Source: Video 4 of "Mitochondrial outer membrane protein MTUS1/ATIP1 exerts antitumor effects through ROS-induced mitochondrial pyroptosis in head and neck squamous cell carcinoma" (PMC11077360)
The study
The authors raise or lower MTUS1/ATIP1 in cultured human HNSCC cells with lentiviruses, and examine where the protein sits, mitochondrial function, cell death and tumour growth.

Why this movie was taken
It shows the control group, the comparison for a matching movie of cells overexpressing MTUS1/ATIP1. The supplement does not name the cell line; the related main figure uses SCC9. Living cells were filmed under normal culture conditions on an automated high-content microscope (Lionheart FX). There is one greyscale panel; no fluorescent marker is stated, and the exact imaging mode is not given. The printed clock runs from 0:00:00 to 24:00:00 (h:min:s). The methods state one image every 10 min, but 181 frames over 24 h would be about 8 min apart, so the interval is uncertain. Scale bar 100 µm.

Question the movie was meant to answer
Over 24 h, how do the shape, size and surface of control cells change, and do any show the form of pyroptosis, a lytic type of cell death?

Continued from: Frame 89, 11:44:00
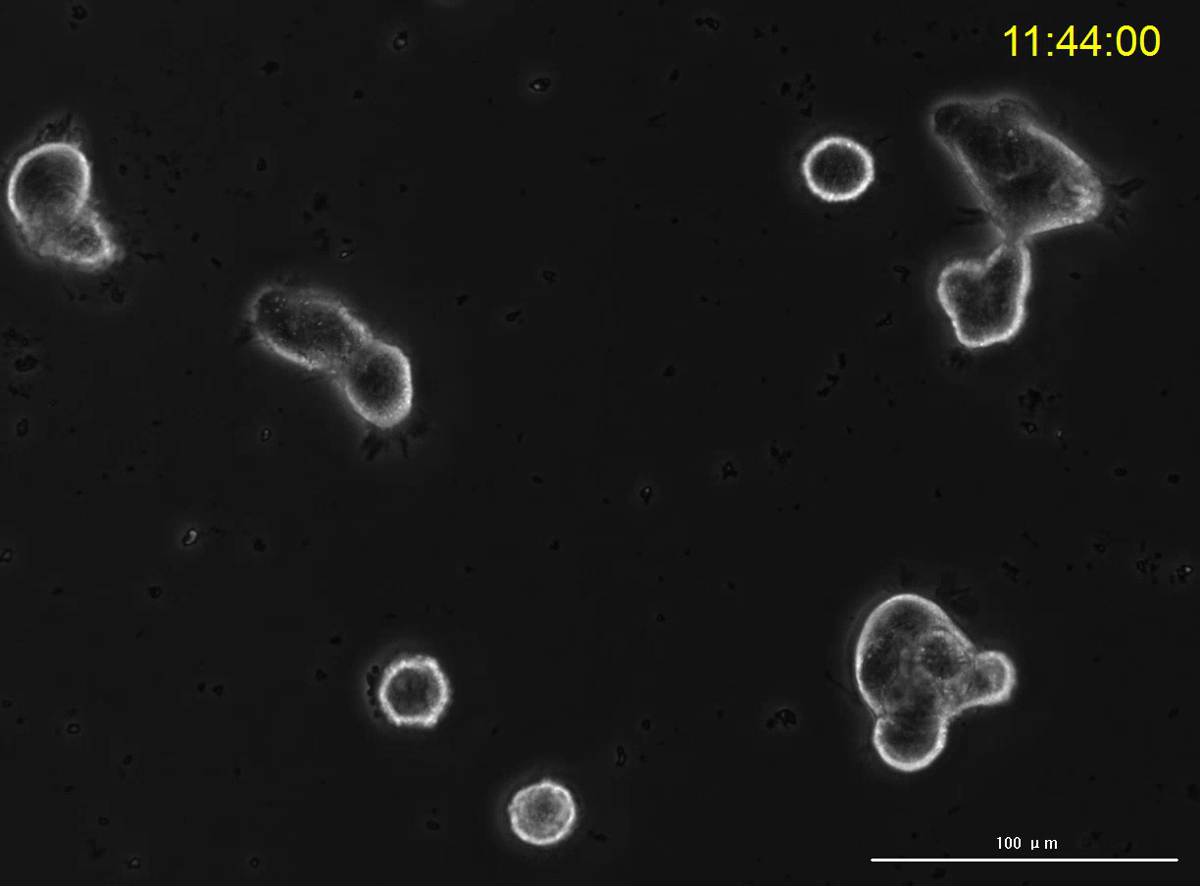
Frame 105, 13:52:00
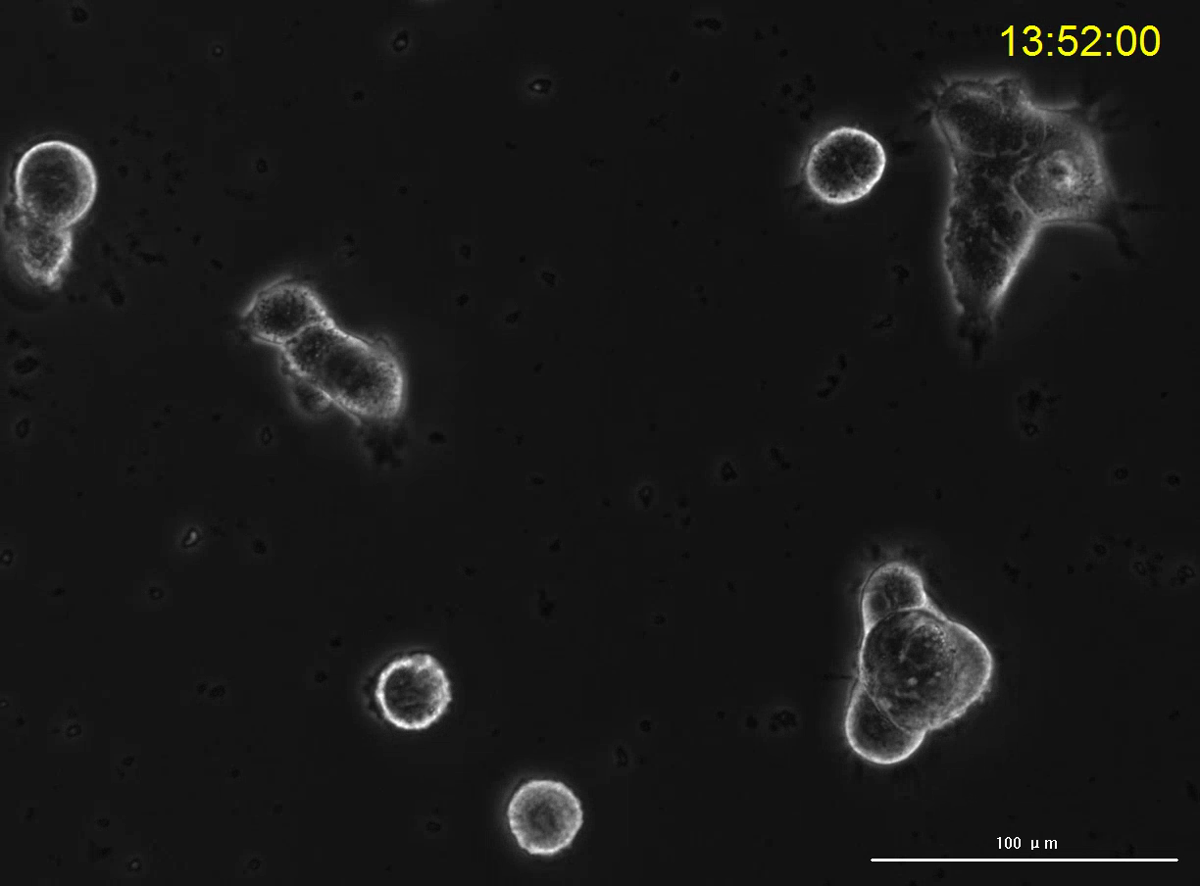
The control cells are shifting from loose aggregates toward attached, cohesive colonies. The heart-shaped group below the spindle-shaped group rounds up by 12:08, then its neck widens as it tapers. An internal boundary reappears by 13:12, and by 13:52 both groups form one low sheet, with spikes at its tip and a curved boundary around the corner cell. The granular body lay at that corner until 13:28; by 13:44 it sits over the cell's middle, inside a ring, so a neighbour has probably spread beneath it or taken it in. A nucleus is a less likely reading of this bright structure. Cadherin contacts are probably spreading while integrin grip flattens the cells. The fading rims fit lost height, since outlines and internal boundaries persist.

The trio again resolves into linked cells by 12:08, and its members then flatten and grow spikes, a second attempt at spreading.

The cluster absorbs its ring-bearing lobe by about 12:24, then pushes out a new upper lobe. Two round profiles overlie the mass at 12:08 and then give way to one broad central profile, favouring overlapping cells, although cell-in-cell engulfment or a division seen from above remains possible.

The daughter spheres and lowest cell remain round, with only slight size changes. The edge pair's granular partner swings beneath its neighbour, still intact. No cell ruptures.

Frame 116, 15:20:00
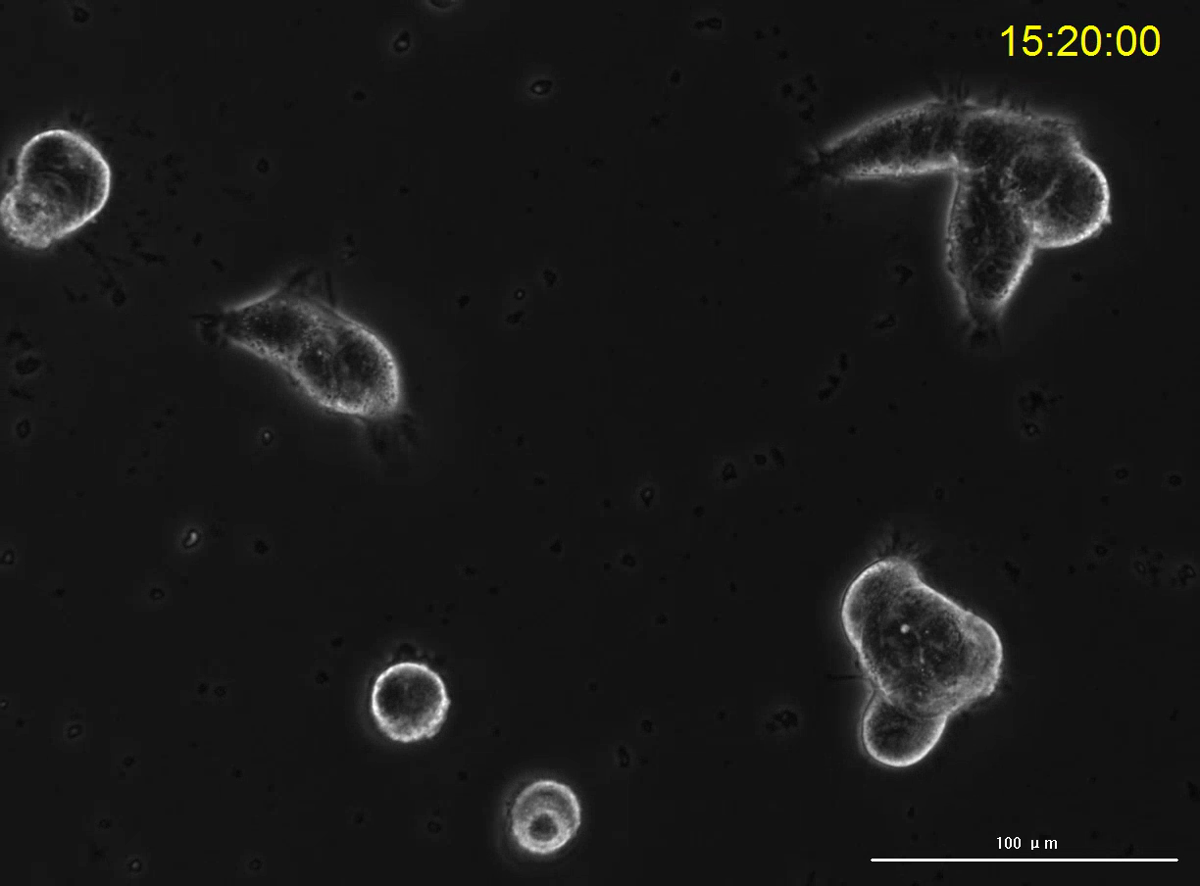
The control cells keep joining attached colonies, and the edge pair most likely gains a cell. Its smooth partner is a tight, bright dome behind the granular one at 14:24, is two separate round lobes at 14:32, and by 14:56 the lobes have closed into one rounded outline. That speed and course fit division followed by daughters settling back; a bleb is less likely, because both lobes are cell-like and neither swells on. The granular partner stays whole throughout.

The round body beside the low sheet, probably the newest daughters' sphere, becomes oval by 14:08, meets the sheet around 14:24, and by 14:40 is a slender arm with its free tip on the substrate. Such rapid elongation without detachment suggests polarised integrin grip plus a new cadherin junction. Within the sheet, the granular body slides off the corner cell toward the middle, and that cell rounds up by 15:20 with a brighter rim and a short bar inside. This could be lost adhesion or mitotic entry, and a furrow would decide.

The trio consolidates into one tapered group as its small granular side body disappears, arguing against a lytic balloon. The cluster's upper lobe merges into the mass.

The lowest cell is the one to watch: a ring appears inside it by 14:48 and becomes an off-centre round profile about 11 µm wide, perhaps a vacuole or an overlying bleb. Its outline barely changes, so this is not swelling, and no cell ruptures.

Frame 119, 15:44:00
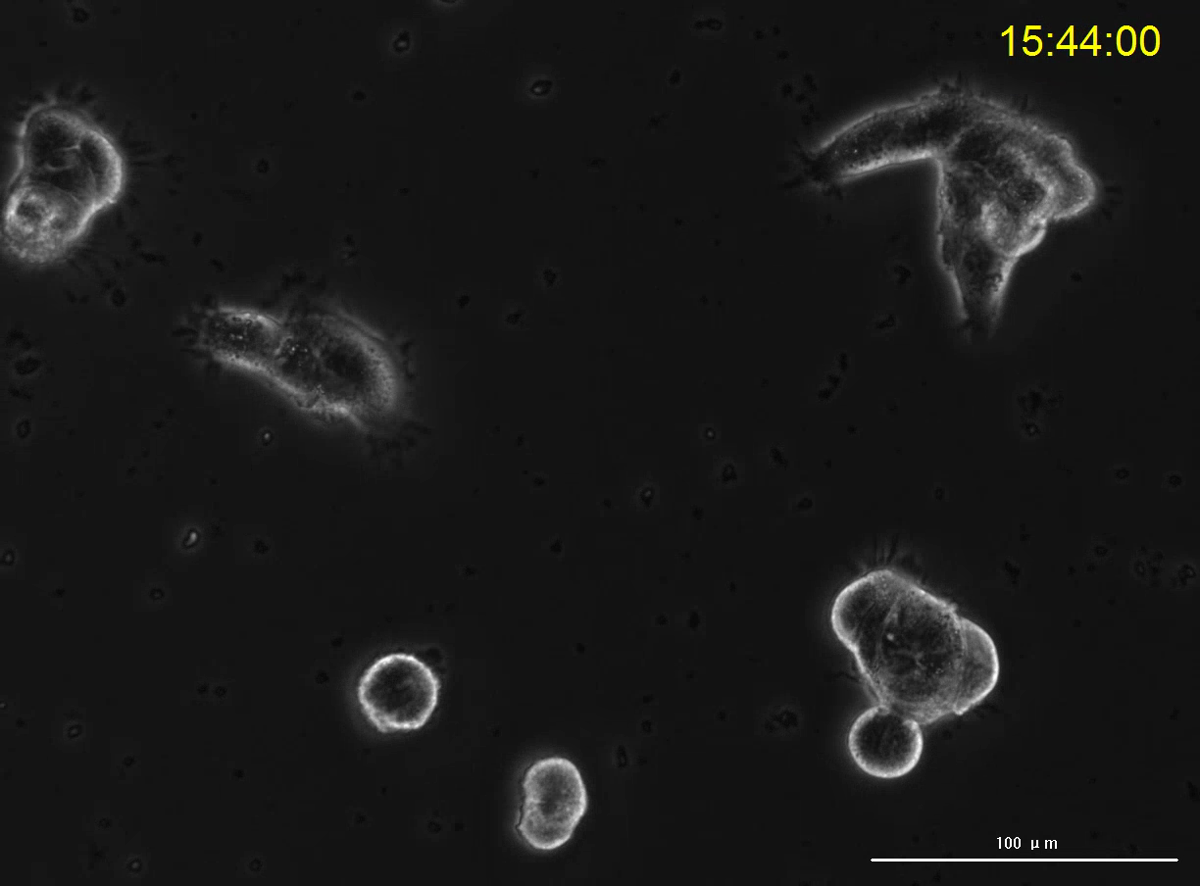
The control sheet is proliferating as well as attaching. Its rounded cell divides, settling the last note's question in favour of mitotic entry over lost adhesion. The cell stays round at 15:28 with a short internal bar, possibly a metaphase plate, then becomes two lobes by 15:36, separated by a cleft at 15:44. The uneven, brighter lobes fit cortical blebbing and daughter re-spreading, while neighbours keep their grip and outlines.

The lowest cell passes through a lobed form at 15:28 into a waisted capsule about 33 µm long, which shortens to about 31 µm. This is either division or an overlapping doublet tipping sideways; the inner profile was more likely an overlying cell or bleb than a vacuole. It neither balloons nor collapses.

One cell of the cluster rounds to about 24 µm on a narrow neck, perhaps entering mitosis or loosening its junction. The trio and edge pair flatten, their rims fading and spikes persisting, probably renewed integrin-based spreading. No cell ruptures.

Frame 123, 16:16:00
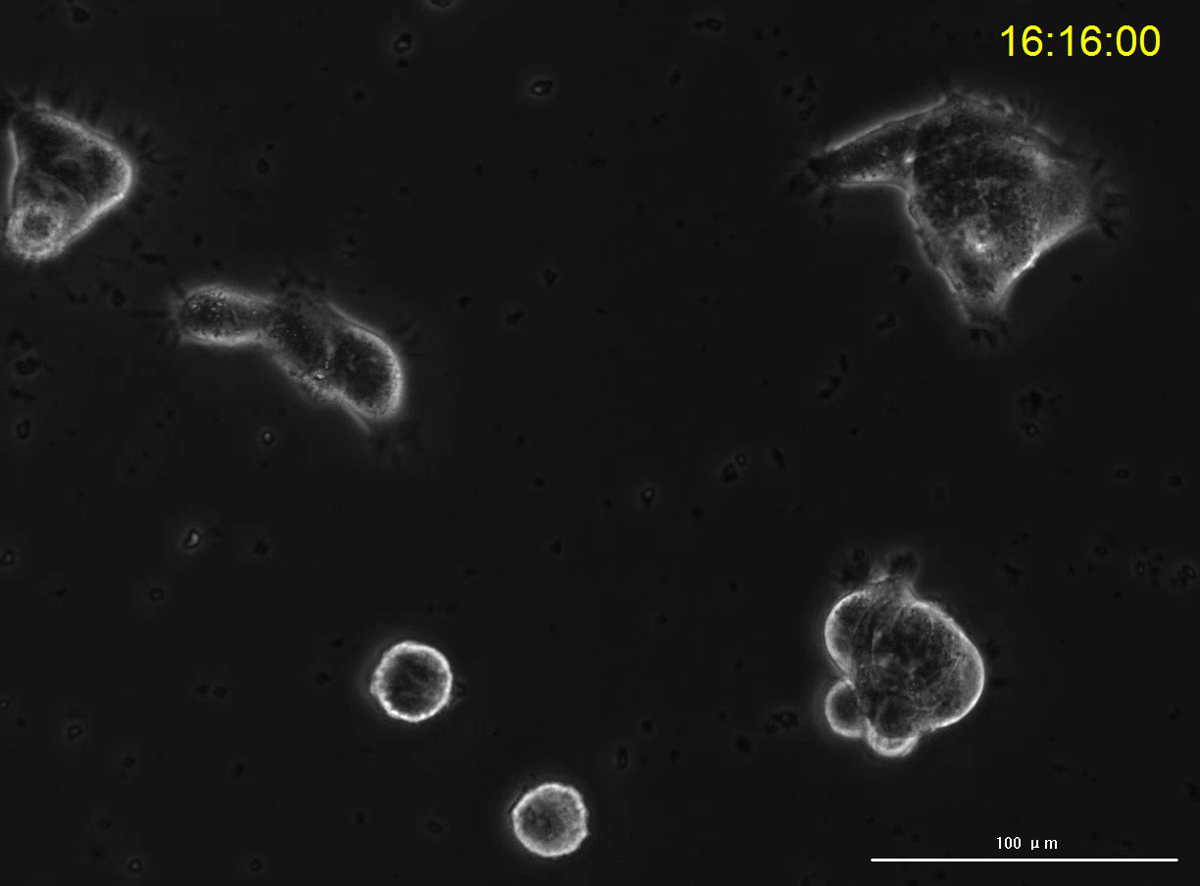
The control cluster is proliferating too: its rounded cell divides, favouring mitotic entry over a loosening junction. The parent, about 24 µm across, is intact at 15:52 and has become two angular, linked daughters at 16:00. They round to roughly 15 µm by 16:08 and are drawn against the mass by 16:16. The angular stage probably reflects cytokinetic stretching and cortical remodelling while contacts hold; neither daughter balloons.

In the sheet, the earlier daughters' lobes flatten into the margin by 16:00, and the sheet broadens with spikes at its corners, as expected if integrin grip returns after mitosis. The trio narrows at its contacts and by 16:16 shows three segments, so its earlier smooth outline hid separate cells. The edge pair spreads into a triangle, with the granular partner's round profile still in one corner.

The lowest cell goes from capsule to a sphere of about 24 µm by 16:00, favouring a tipping or compacting doublet, though recent division remains possible. No cell ruptures.

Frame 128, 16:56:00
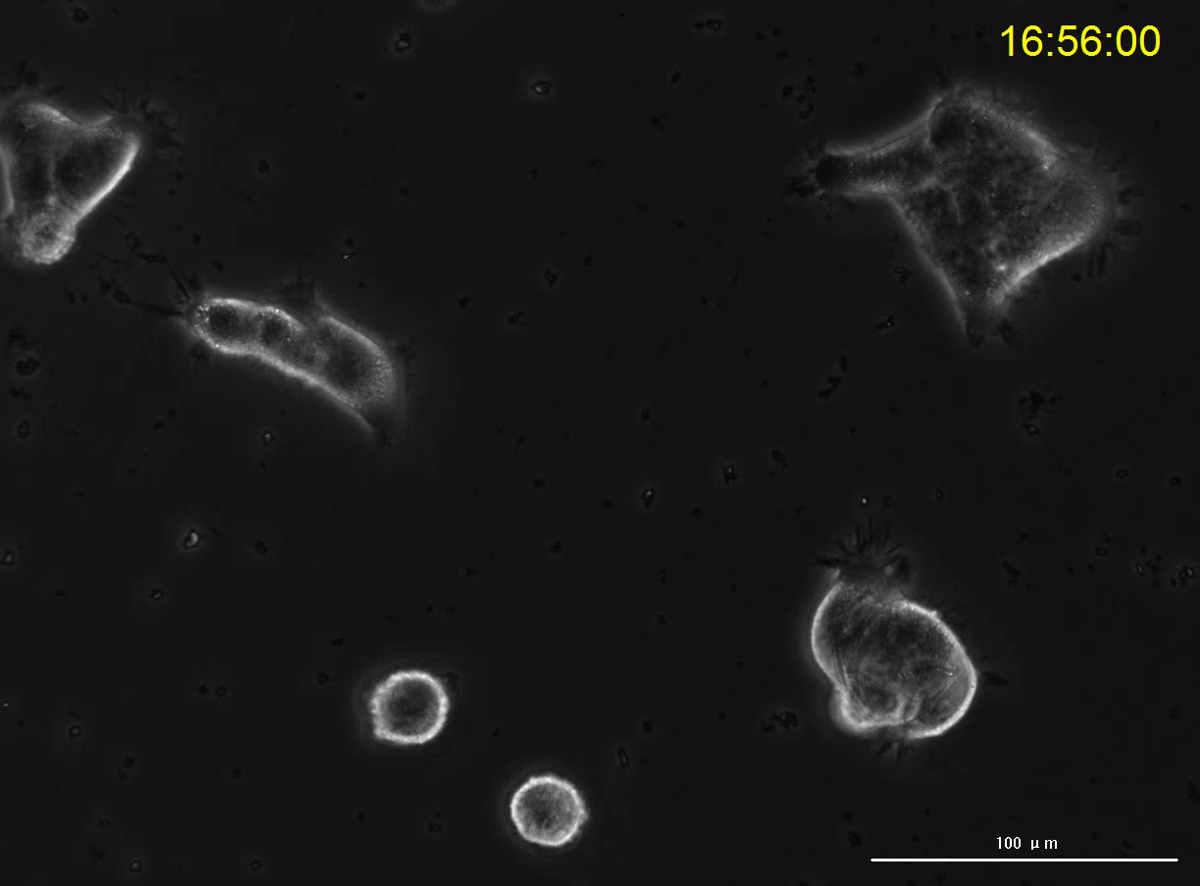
The control cells finish re-integrating after mitosis and pull their groups into tighter, better-anchored units. In the cluster, the two new daughters flatten against the mass by 16:24. One is still a small round lobe at 16:32, but by 16:56 only a shallow bulge and curved internal boundaries remain, probably as cadherin contacts widen and cortical tension falls. At the opposite pole a fan of spikes spreads onto the substrate, so this long-rounded cluster may be starting integrin-based attachment.

The trio's neck fills in by 16:40. Its three cells stay separated by internal boundaries but now share one smooth, concave edge between two tapered, spiked ends. This shape suggests contractile tension, perhaps through linked actomyosin, held between adhesive ends.

The sheet keeps its arm anchored and its free margin broadens. The edge pair's upper margin becomes concave as a corner extends, with the granular partner bulging but intact. The two round bodies stay near 24–26 µm with minor knobs. No cell balloons or ruptures.

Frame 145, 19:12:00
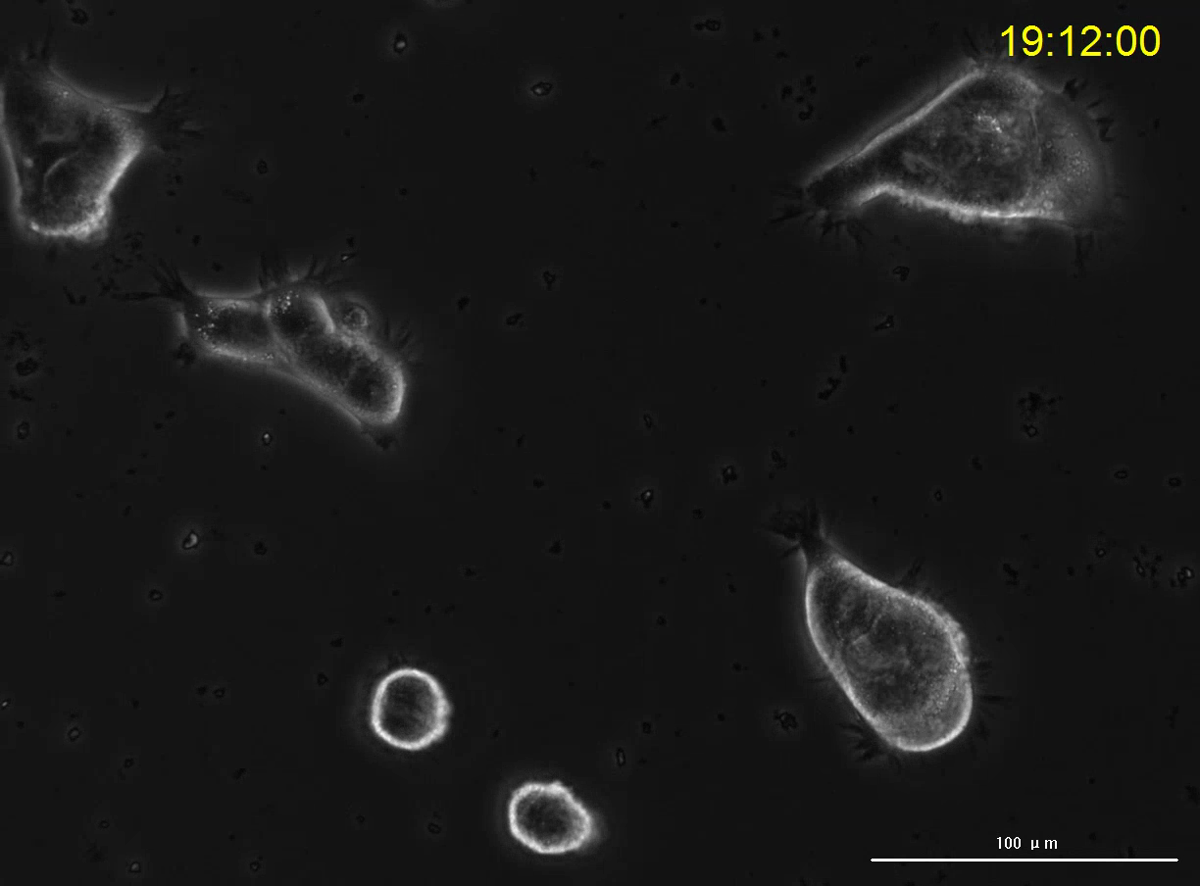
The control groups are polarising: their cells keep hold of one another while adhesions at one edge advance and others let go. The sheet spreads a broad, faint lamella away from its arm through 18:48. Between then and 19:12 its lower spiked corner releases, and the margin snaps into a bright, shallow curve. Integrin grip there probably yielded to actomyosin tension; the outline and internal structure survive, so this is retraction rather than lysis.

In the trio, the cell at the end away from the anchored tip is a sphere of about 23 µm by 17:44 and still at 18:08, then two lobes at 18:16, most likely another division. The daughters settle back by 18:48. A small ring-bearing body sits on the upper margin at 19:12. Similar small granular bodies have lain against this group since the start, so it is more likely a lingering cell fragment than a new lytic bleb, though its identity was not followed throughout.

The cluster tapers into a smooth teardrop on a spiked stalk, supporting substrate attachment. The edge pair retracts its corner, then re-extends it. The lowest body shows an internal boundary at 17:20, favouring a doublet, and no cell ruptures.

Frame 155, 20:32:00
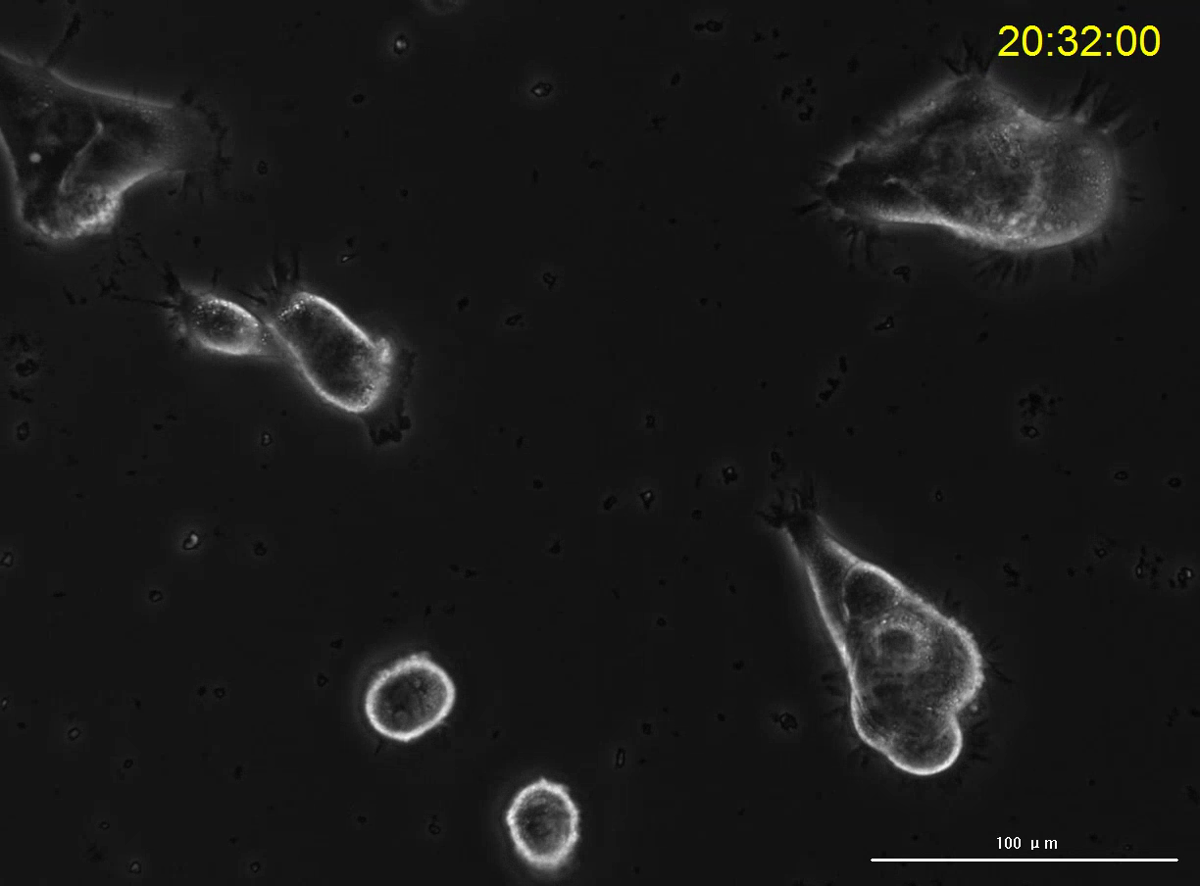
The control cells keep trading neighbour contact against substrate grip, and both are quickly reversible. In the trio, the cell at the anchored end narrows to a thin neck by 19:28, lets go of its tip and becomes a sphere of about 20 µm at 20:16. By 20:32 it is elongated, spiked and joined to its neighbours again. Cortical tension probably won briefly after integrin adhesions released; no furrow forms, so this is not division. The other end flattens until 20:08, then recoils into a smooth capsule. The small ring-bearing body moves over the margin without enlarging and is no longer distinct by 20:32, arguing against a lytic balloon.

The sheet's arm retracts between 19:36 and 19:52, then re-extends, while new spikes line its margin. The edge group spreads a low lamella from its corner.

The cluster lengthens its stalk and bulges a cell-sized lobe, with internal profiles that are probably overlapping cells, though engulfment remains possible. The two round bodies become slightly oval, and no cell ruptures.

